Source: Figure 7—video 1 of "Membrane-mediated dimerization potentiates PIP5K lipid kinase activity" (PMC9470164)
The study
The authors rebuild lipid phosphorylation reactions without cells, using purified proteins on supported lipid bilayers on glass, and film them by TIRF microscopy. PIP5K converts the lipid PI(4)P into PI(4,5)P2. They compare the normal human kinase PIP5KB with a mutant altered at the interface between two kinase molecules.

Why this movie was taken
It shows the normal kinase (5 nM PIP5KB) with no opposing phosphatase; a companion movie shows the mutant. The frames do not name the protein; this comes from the caption. The bilayer, initially 96% DOPC and 4% PI(4)P, is divided by chromium barriers on the glass into 5 µm × 5 µm squares (corrals), all sharing the same solution above. The grey signal is 20 nM Alexa488-PLCδ, a sensor that binds PI(4,5)P2, so brighter membrane means more PI(4,5)P2. Single panel; the printed clock runs from 0 to 1198 s. Scale bar 10 µm.

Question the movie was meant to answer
How does the PI(4,5)P2 signal change over time in each corral, and how do the corrals compare with one another?

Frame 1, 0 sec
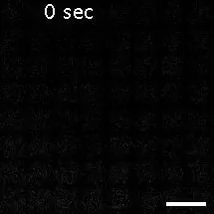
This is a signalling reaction rebuilt from purified parts: a fluid bilayer holding the substrate PI(4)P, the kinase PIP5KB in the solution above, and PLCδ, whose binding reports the product, PI(4,5)P2. PIP5KB works at the membrane surface, transferring phosphate from ATP (presumably supplied in the solution) to PI(4)P. Earlier work shows that PIP5K binds PI(4,5)P2 more tightly than PI(4)P, so each lipid it makes can help hold or recruit more kinase, a positive feedback loop (PMC11405805). Contact between two kinase molecules may strengthen that loop, which is why the interface mutant is the comparison.

The chromium barriers stop lipids diffusing between corrals, while proteins can still exchange through the shared solution. Each corral is therefore a separate small reaction, and differences in when kinase molecules arrive and how long they stay could make identical membranes diverge. With no phosphatase present, nothing should reverse the reaction.

At 0 s the membranes are essentially unconverted: almost no PLCδ is bound, and the corrals stand out only faintly from the barriers. The fine speckle is mostly compression noise, and the slightly higher signal in the bottom rows grades smoothly across the field, so it is more likely uneven background or illumination than corrals that have started early.

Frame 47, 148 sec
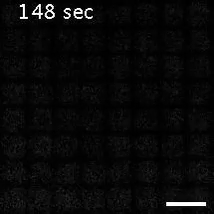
PIP5KB is converting its substrate only slowly, and the reaction is still in its lag phase. PLCδ binding has risen slightly in essentially every corral, mostly after about 70 s, so the grid is now easier to make out, but the membranes remain almost dark as recorded. With little PI(4,5)P2 present, kinase molecules probably land rarely and leave soon, each making a little product before the feedback can hold more of them there. Since nothing removes that product, even this slow work should accumulate and prime each membrane for faster conversion.

No corral has clearly broken away from its neighbours. The brighter rows are those that were already brighter at 0 s, and their lead has stayed about the same size while every row rose, as an added background would do and an early start would not. By my estimate each corral holds about a million PI(4)P molecules, so any later divergence would more likely come from chance in the few bound kinases than from scarce substrate.

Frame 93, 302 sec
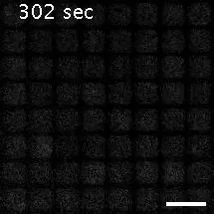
PIP5KB is still adding PI(4,5)P2 in every corral, and the product keeps accumulating without any visible reversal, as expected with no phosphatase. PLCδ binding has risen to about twice its level at 148 s, so the whole grid now stands out from the barriers, yet the membranes remain dim as recorded. The pace itself has increased by about half between the start and the end of this interval. That is more than plain accumulation at a steady rate would give, and it fits product beginning to hold more kinase on the membrane, although the recorded signal may not be strictly proportional to PI(4,5)P2 at such low levels.

The first signs of divergence are two corrals: one near the left side, two rows above the bottom, ahead since about 150 s, and the fourth from the left in the row below it, which has drawn nearly level. Both now carry roughly one and a half times the average gain, while the first leader's right-hand neighbour has gained least of all. Uneven illumination is unlikely to differ so sharply between adjacent squares. The leading membranes probably caught or kept a few more kinases early, though a local difference in bilayer quality is possible. The remaining corrals are still advancing nearly together.

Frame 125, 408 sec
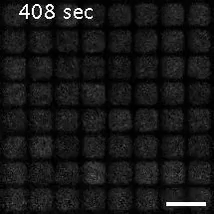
PIP5KB is still raising PI(4,5)P2 in every corral, and individual membranes are now drifting apart modestly. PLCδ binding has climbed to about 1.7 times its level at 302 s, at a gradually increasing pace and with no sudden jump in any square. The corral fourth from the left in the row above the bottom passes the first leader from about 356 s and is now clearly ahead. The seventh in the same row has caught up with the first leader too. The laggard beside that first leader remains among the dimmest.

These ranks largely persist over many frames, as expected if each membrane keeps the product it makes while sharing the same kinase solution. Early chance differences in kinase binding probably set them, though fixed differences in bilayer quality or substrate content would also persist. Yet the spread among corrals, relative to their average, has hardly grown, and the first leader's relative advantage has shrunk. Feedback may therefore be amplifying differences only weakly so far, with its neighbours building up enough product to recruit kinase too.

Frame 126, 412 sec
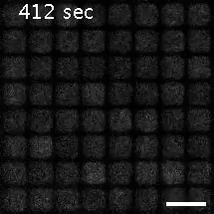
PIP5KB has not visibly changed any membrane in these 4 s. PLCδ binding keeps the same level and much the same ranking, with the three leading corrals still ahead and the laggard still dim. At the pace of the previous interval, PI(4,5)P2 would rise only a few percent in this time, less than the flicker between frames, so the steadiness does not mean the kinase has paused. It does show that no corral has switched abruptly to high product.

Within each square, the fine texture reshuffles without leaving a lasting bright patch, and most of it is compression noise. That gives no sign of a local product hotspot. In fluid bilayers like this one, lipids typically spread across 5 µm within several seconds, so new PI(4,5)P2 is probably shared across its whole corral, and any feedback would then act on the corral as a unit.

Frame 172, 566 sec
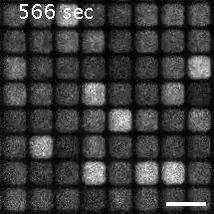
PIP5KB's positive feedback now appears to be taking hold corral by corral. PLCδ binding rises slowly until about 460 s. It then steepens sharply in eight scattered corrals, including both early leaders, while most others only roughly double or triple. In those eight the fractional pace itself roughly doubles, from about 0.7% to 1.4% per second, so the rise outruns a simple exponential. Product has probably become dense enough to retain kinase faster than it leaves, perhaps helped by kinase-kinase contacts: in other experiments PIP5K pairs up, and works faster, once it is crowded to about 100 molecules per µm² (PMC11405805).

Early rank largely foretells the outcome: the eight were all among the nine most advanced at 412 s, though their order has changed. The right-edge corral in the third row, ninth then, now matches or exceeds the first leader. The corral directly below it has not quite doubled. Such contrast across one barrier, under shared solution, favours chance kinase binding whose effect is remembered as product, though lasting membrane differences would also keep the ranks. The second leader, brightest at 538 s, has since been caught by others, possibly because its PI(4)P is running low. Each fast corral brightens throughout, consistent with rapid lipid mixing inside it.

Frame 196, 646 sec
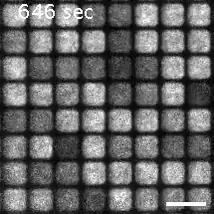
PIP5KB's feedback has now carried about half of the corrals through their fast phase, each at its own moment. Corrals already fairly bright at 566 s, such as those on the left edge in the third and fourth rows, finish first, by about 600 s. Others follow one after another. The last half of each rise takes roughly 40 to 60 s, but it follows a much longer gradual climb. This staggered switching fits variation largely in when feedback takes hold.

The eight early corrals have levelled off, and later ones approach much the same brightness. That supports PI(4)P running out in membranes with similar starting substrate. A limit on PLCδ binding is less likely, because in similar corrals less than about 0.1% of PI(4,5)P2 is occupied by the sensor (PMC8617498).

About 18 membranes remain well below that level, most clearly the right-edge corral in the fourth row and the original laggard, which sits between two bright neighbours. No conversion front crosses the barriers, and early and late corrals lie scattered without clustering, so neighbouring product does not trigger them. Both have still gained about 40% since 566 s, so they are delayed rather than inert, though slower or defective membranes remain possible.

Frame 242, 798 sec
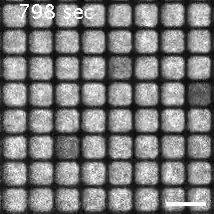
PIP5KB has brought almost the whole array to completion: 61 of the 64 corrals now sit at nearly the same PLCδ level, most of them by about 720 s. Such similar endpoints after very different start times strengthen the case that each membrane held much the same PI(4)P and used most of it. The earliest corrals do not lose signal as the others convert. They creep up by another few percent, as if the last PI(4)P is converted slowly.

Three membranes still trail: the fifth corral in the third row, the right-edge corral in the fourth, and the original laggard. All are brightening, so they are delayed rather than inert.

The late corrals also climb more slowly. The fifth in the second row takes roughly 80 s over the last half of its rise, against about 40 s in the first eight, so timing alone no longer explains the spread. Having the same amount of product therefore does not guarantee the same rate. Converted neighbours may be holding kinase that would otherwise be free in solution, or these membranes may simply recruit it poorly.

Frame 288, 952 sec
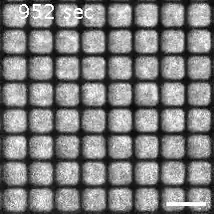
PIP5KB has now converted the last three membranes, so all 64 corrals reach nearly the same PLCδ level. They finish in the order of their brightness at 798 s: the fifth corral in the third row by about 830 s, the original laggard by about 845 s, and the right-edge corral in the fourth row by about 880 to 900 s. Their arrival near the common plateau weakens the earlier idea that these membranes were badly defective. All three nevertheless settle slightly low, about 4 to 10% below their neighbours, so slightly less substrate, a subtler bilayer difference or weaker kinase recruitment remains possible.

The right-edge corral takes roughly 90 s over the last half of its rise, well beyond the 40 to 60 s of many earlier ones, which again suggests fewer kinases working on it, but not why.

Converted corrals hold their signal, as expected with no phosphatase. Chance and feedback probably set when each membrane switched, while substrate supply set a nearly shared endpoint.

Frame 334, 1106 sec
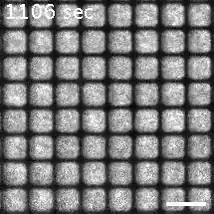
PIP5KB produces no further visible conversion: all 64 corrals hold nearly the same PLCδ plateau for these 154 s, drifting down by only about 2% together. The last corral to convert, at the right edge of the fourth row, stays about 10% below its neighbours, and the original laggard is about as low. Across the array, later corrals tend to end slightly dimmer. The slowest membranes may therefore have held a little less usable PI(4)P, although the difference is far smaller than the spread in timing and some of it could be optical.

The likeliest reason for the plateau is that PI(4)P is nearly used up everywhere. Kinase probably remains bound to its product with little left to phosphorylate.

The level signal reflects lasting product rather than fixed sensor, since PLCδ typically binds and leaves within seconds. Exchange with unbleached sensor from solution would also keep photobleaching as small as the slight shared decline suggests.

With no phosphatase to restore substrate, no membrane returns to a low state. The corrals' differences were therefore mostly transient, lying in when and how fast each converted far more than in where it ended.

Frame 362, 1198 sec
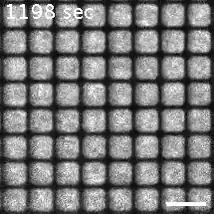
PIP5KB makes no further visible change by the end of the recording: all 64 corrals keep nearly the same PLCδ plateau, within roughly 1% of the level at 1106 s. Small differences between corrals are partly lasting. The seventh in the fifth row has stayed several percent above average since well before this interval, and the slowest converters stay several percent below. Membrane quality, substrate content or optics could each account for that. The earliest corrals have now held their product for roughly 600 s, which also argues against appreciable lipid loss or contaminating phosphatase activity.

Across the movie, each membrane passed through a shared slow lag, then a steep rise at its own time and pace, from about 460 s in the first to about 900 s in the last, and finally a nearly common endpoint. That pattern fits product feedback amplifying early differences in kinase binding until PI(4)P ran low. Because the kinase itself is not imaged, its recruitment remains inferred, and whether kinase-kinase contact drives the spread depends on comparison with the interface mutant.

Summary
PIP5KB converts PI(4)P to PI(4,5)P2 in 64 isolated membranes sharing one protein solution. From earlier work, the kinase binds its product more tightly than its substrate, so each lipid made can hold more kinase at the membrane (PMC11405805).

Almost no PLCδ is bound at 0 s. Product accumulates at a slowly increasing pace through 302 s, with modest differences by 408 s. From about 460 s, eight corrals steepen sharply and stand out at 566 s. Most others follow at their own moments, many taking 40 to 60 s over the last half of their rise; by 798 s, 61 sit near one level. The last three finish between about 830 and 900 s, and all then hold nearly steady to 1198 s.

Product feedback amplifying early differences in kinase binding, then PI(4)P running low, best explains this course. The product persists as expected without a phosphatase. Kinase recruitment is inferred because the kinase was not imaged. PLCδ saturation is an unlikely cause of the plateau, because the sensor occupies very little of the product in similar corrals (PMC8617498).

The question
In each corral, the PI(4,5)P2 signal passes through a slow lag, a steep rise and a plateau, with no reversal beyond a few percent of late, shared dimming. Corrals differ strongly in when they rise, reaching half their final level between about 500 and 780 s, and also in how fast, but end at nearly the same PLCδ level.

The movie answers this clearly. The 408 s frame shows modest divergence, 566 s the strong contrast between neighbours, 798 s the last stragglers, and 952 and 1198 s the shared endpoint. It does not establish why corrals differ: chance kinase binding is likely, but bilayer quality could contribute. In the companion mutant movie, with twice the kinase, corrals rise more gradually and much more nearly together (half-rise times vary by about 4%, against about 8% here). That fits kinase-kinase contact sharpening and spreading the response, but it is one recording of each at different concentrations.

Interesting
First, late corrals convert more slowly: even at the same product level, halfway up, the last eight climb less than half as fast as the first eight. Converted membranes may be holding kinase that would otherwise be free, or these membranes may recruit it poorly. The slowing is fairly certain, the cause is not. Imaging labelled PIP5KB and replenishing it by flow would separate these.

Second, early rank strongly predicts switching: the first eight were all among the nine most advanced at 412 s, and the last three to finish were the three least advanced at 302 s. Either chance early binding is remembered as product, or membranes differ lastingly. Resetting the same corrals with phosphatase, washing and repeating would help: reshuffled ranks favour chance, repeated ranks fixed membrane differences.

Third, later corrals tend to end slightly dimmer, the last three by about 4 to 10% relative to their neighbours. They may have held a little less usable PI(4)P or poorer bilayer, which would argue that timing is not purely chance. I am unsure, since optics could contribute. A lipid-linked dye measuring the membrane in each corral before the reaction would test this.

